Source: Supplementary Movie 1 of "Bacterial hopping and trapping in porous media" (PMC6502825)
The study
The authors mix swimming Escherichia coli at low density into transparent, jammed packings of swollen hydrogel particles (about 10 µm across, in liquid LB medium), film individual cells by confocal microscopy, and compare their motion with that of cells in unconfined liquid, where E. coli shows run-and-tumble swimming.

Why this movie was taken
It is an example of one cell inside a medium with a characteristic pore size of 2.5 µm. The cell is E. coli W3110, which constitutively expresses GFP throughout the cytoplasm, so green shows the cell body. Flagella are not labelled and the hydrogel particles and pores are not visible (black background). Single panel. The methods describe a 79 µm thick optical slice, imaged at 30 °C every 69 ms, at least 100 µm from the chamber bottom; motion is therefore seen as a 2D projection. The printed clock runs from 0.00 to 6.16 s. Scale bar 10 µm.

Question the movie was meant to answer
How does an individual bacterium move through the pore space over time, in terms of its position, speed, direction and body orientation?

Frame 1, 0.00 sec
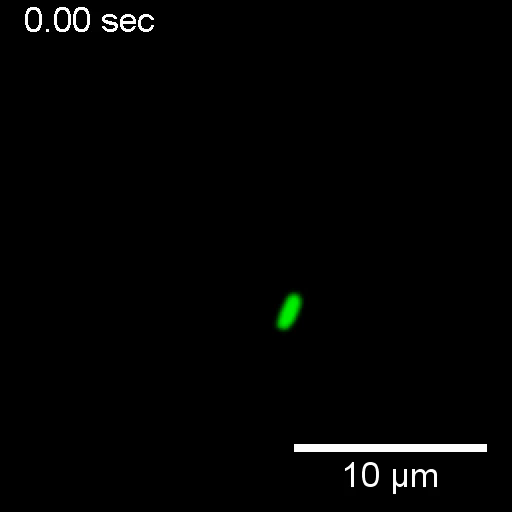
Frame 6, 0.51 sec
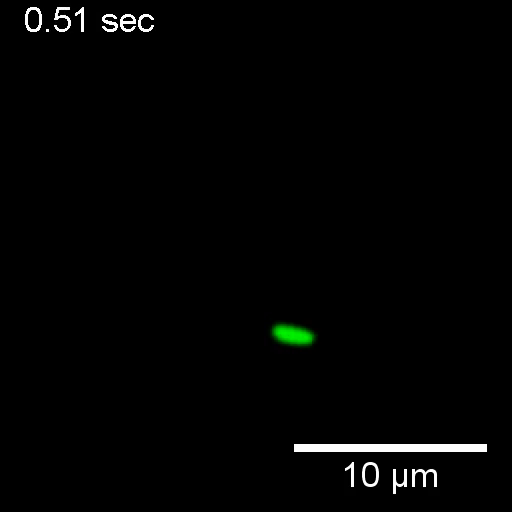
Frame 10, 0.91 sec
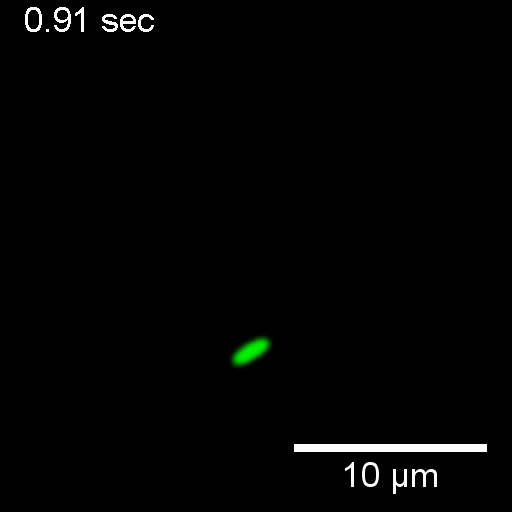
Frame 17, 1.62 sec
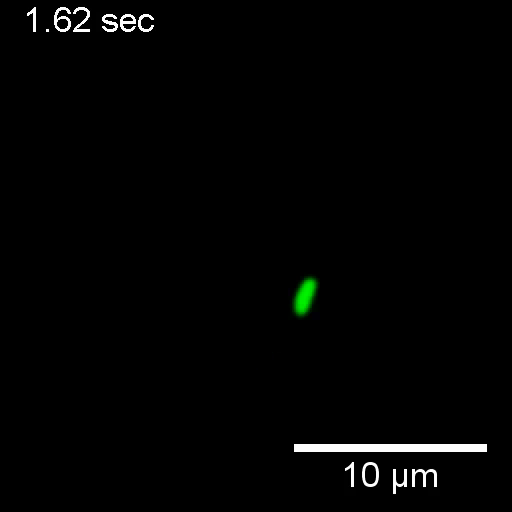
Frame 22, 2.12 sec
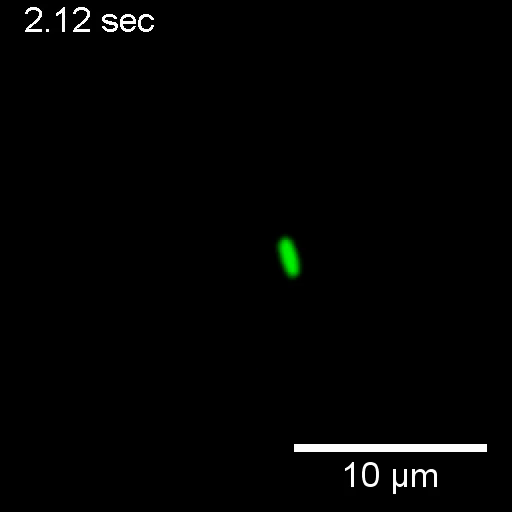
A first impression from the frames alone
The tight traps look like separate dead ends around one shared chamber, with the held rod pointing roughly back toward it. Seen: the cell keeps re-crossing one region about 1-1.5 µm wide (frames 2, 17-18, 26, 50-51). It is held at four distinct places about 2-3.5 µm from that region, on different sides: frames 10-14, 22-25, 32-39 with 44-48, and 55-60. In the first three places the long axis points back to the shared region within roughly 20°; in the fourth it is off by about 20-25°. Inference: the movie may show repeated sampling of blind clefts around one pore body, so successive hops are not independent steps. Hop length would then measure the chamber, and long escape would depend on finding one open throat. The notes treat traps mainly one at a time and do not draw this map.

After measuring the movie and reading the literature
A confined bacterium revisits the same traps
In one movie of one E. coli cell in a gel packing, the cell twice came back to a spot that had already held it, and one of those apparent dead ends later lay on its way out; a single shared chamber with blind ends is not shown.

The shared chamber itself cannot be tested: the gel is dark, the image is a projection through a 79 µm slice, and the other two movies show one trap each. What follows is one cell in one movie.

The first reader saw 6.16 s; the file runs to 11.41 s. Tracking confirms four hold sites at about the stated distances, with axes 12, 2, 8 and 21 degrees from the named hub. The hub is weaker than it looks. It was picked from frames already seen, the busiest part of the track lies 1.2 µm away, and with a free hub random axes do as well 14% of the time. A rod lodged end-on points back along its path anyway.

The firm finding is return to fixed sites. At 2 of 4 sites the cell came back once: within 0.04 µm at T3 and 0.09 µm at T2, with axes 5 and 10 degrees different, after going 2.5 and 5.6 µm away. Independent hops gave two returns that close in 0 of 200,000 runs in 2D and 1 of 200,000 in a projected 3D version. So the holds belong to the surroundings, and successive hops here are not spatially independent.

Backing out is less general than it first seemed. The first five holds end in reversals of 139-180 degrees, but the next five do not (59-83 degrees). Over the whole clip that is 5 of 10, and 3 of 8 under the paper's speed threshold; most rule choices are compatible with random turning. Movie 3's one trap ends in a turn of about 76 degrees.

'Dead end' is also too strong. After its second hold at T2 the cell goes a little further, lingers about 2.5 s and leaves upper right. That site is a neck or lies beside one.

The source paper plots retracing tracks in Fig 2c without comment and models a random walk between traps; measured diffusivity is 0.3 times predicted. Supp Fig 9 shows no excess of reversals inside traps over random points. Whether revisits explain any of the 0.3 is untested.

Leaving a trap by its entrance is in print for P. putida in agar, and dead-end reversals for other flagellated bacteria. What remains is a clear E. coli example of returns to the same place. One chosen cell gives no rate; the authors' full track set would.

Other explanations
1) Tight necks tried more than once, not dead ends. FOR: T2 is passed after its second hold. AGAINST: T1, T3 and T4 are never passed in the clip. 0.45; compatible with the revisits.
2) Central crossings at different depths, not one pore body. FOR: 2D projection through a 79 µm slice. AGAINST: returns show the sites are connected, though not by one chamber. 0.25. Needs 3D imaging of the pore liquid; cannot be run here.
3) Independent hops in random directions. AGAINST: revisits. FOR: turn angles across all holds are compatible with random under most rules, and this is one chosen example with simple nulls. 0.05.
4) Artefact (drift, loop, repeated frames). AGAINST: clock advances, frames differ, approach paths to each revisited site differ. 0.02.
5) Axis pointing to the hub comes only from end-on lodging. FOR: axis is within 29 degrees of the entry step in four of five long early holds (7, 11, 29, 47, 1), and p=0.14 with a free hub. 0.75, for the alignment part.

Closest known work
Nearest: PMC12205082 (opened by passages), P. putida in agar: turns across trapping events peak at 180 degrees, because cells often leave dead ends and cavities by the way they entered. Same: early back-outs. Differs: many tracks, other species, agar. Left as new: two measured returns of one E. coli cell to the same sites in a 3D packing, one of them later passed.
PMC5703839 (opened by passages): flagellated bacteria in agar get stuck in dead ends and escape by reorienting or reversing; mechanism of the filament, no site revisits in the passages read.
PMC8648790 (opened by passages): simulated run-reverse rods with dead-end pores as traps.
PMC13092526 (opened by passages): long E. coli collect in dead ends of 2D devices; density maps.
PMC13188907 (opened by passages): P. aeruginosa pauses, filaments swing between pore openings.
PMC7326100 (search abstract only): E. coli in swarms back out of jams.
PMC6502825: source, opened.

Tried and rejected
Back-out as a general rule: dropped after the whole-clip test (5 of 10; 3 of 8 at the paper's threshold). My earlier p of 6e-4 used only the five early holds with a cutoff chosen afterwards and is withdrawn. Movie 3 as support for back-out: withdrawn, its turn is about 76 degrees. Hub as a special place: weakened. Axis alignment as evidence of a chamber: largely end-on lodging. All holds as blind ends: T2 is passed. Brightness as depth: near display maximum. A back-out walk without walls does not give the revisits either (0 of 200,000). A third close pair, frames 73-81 and 84-88, is not counted: the cell moved only 0.65 µm between.

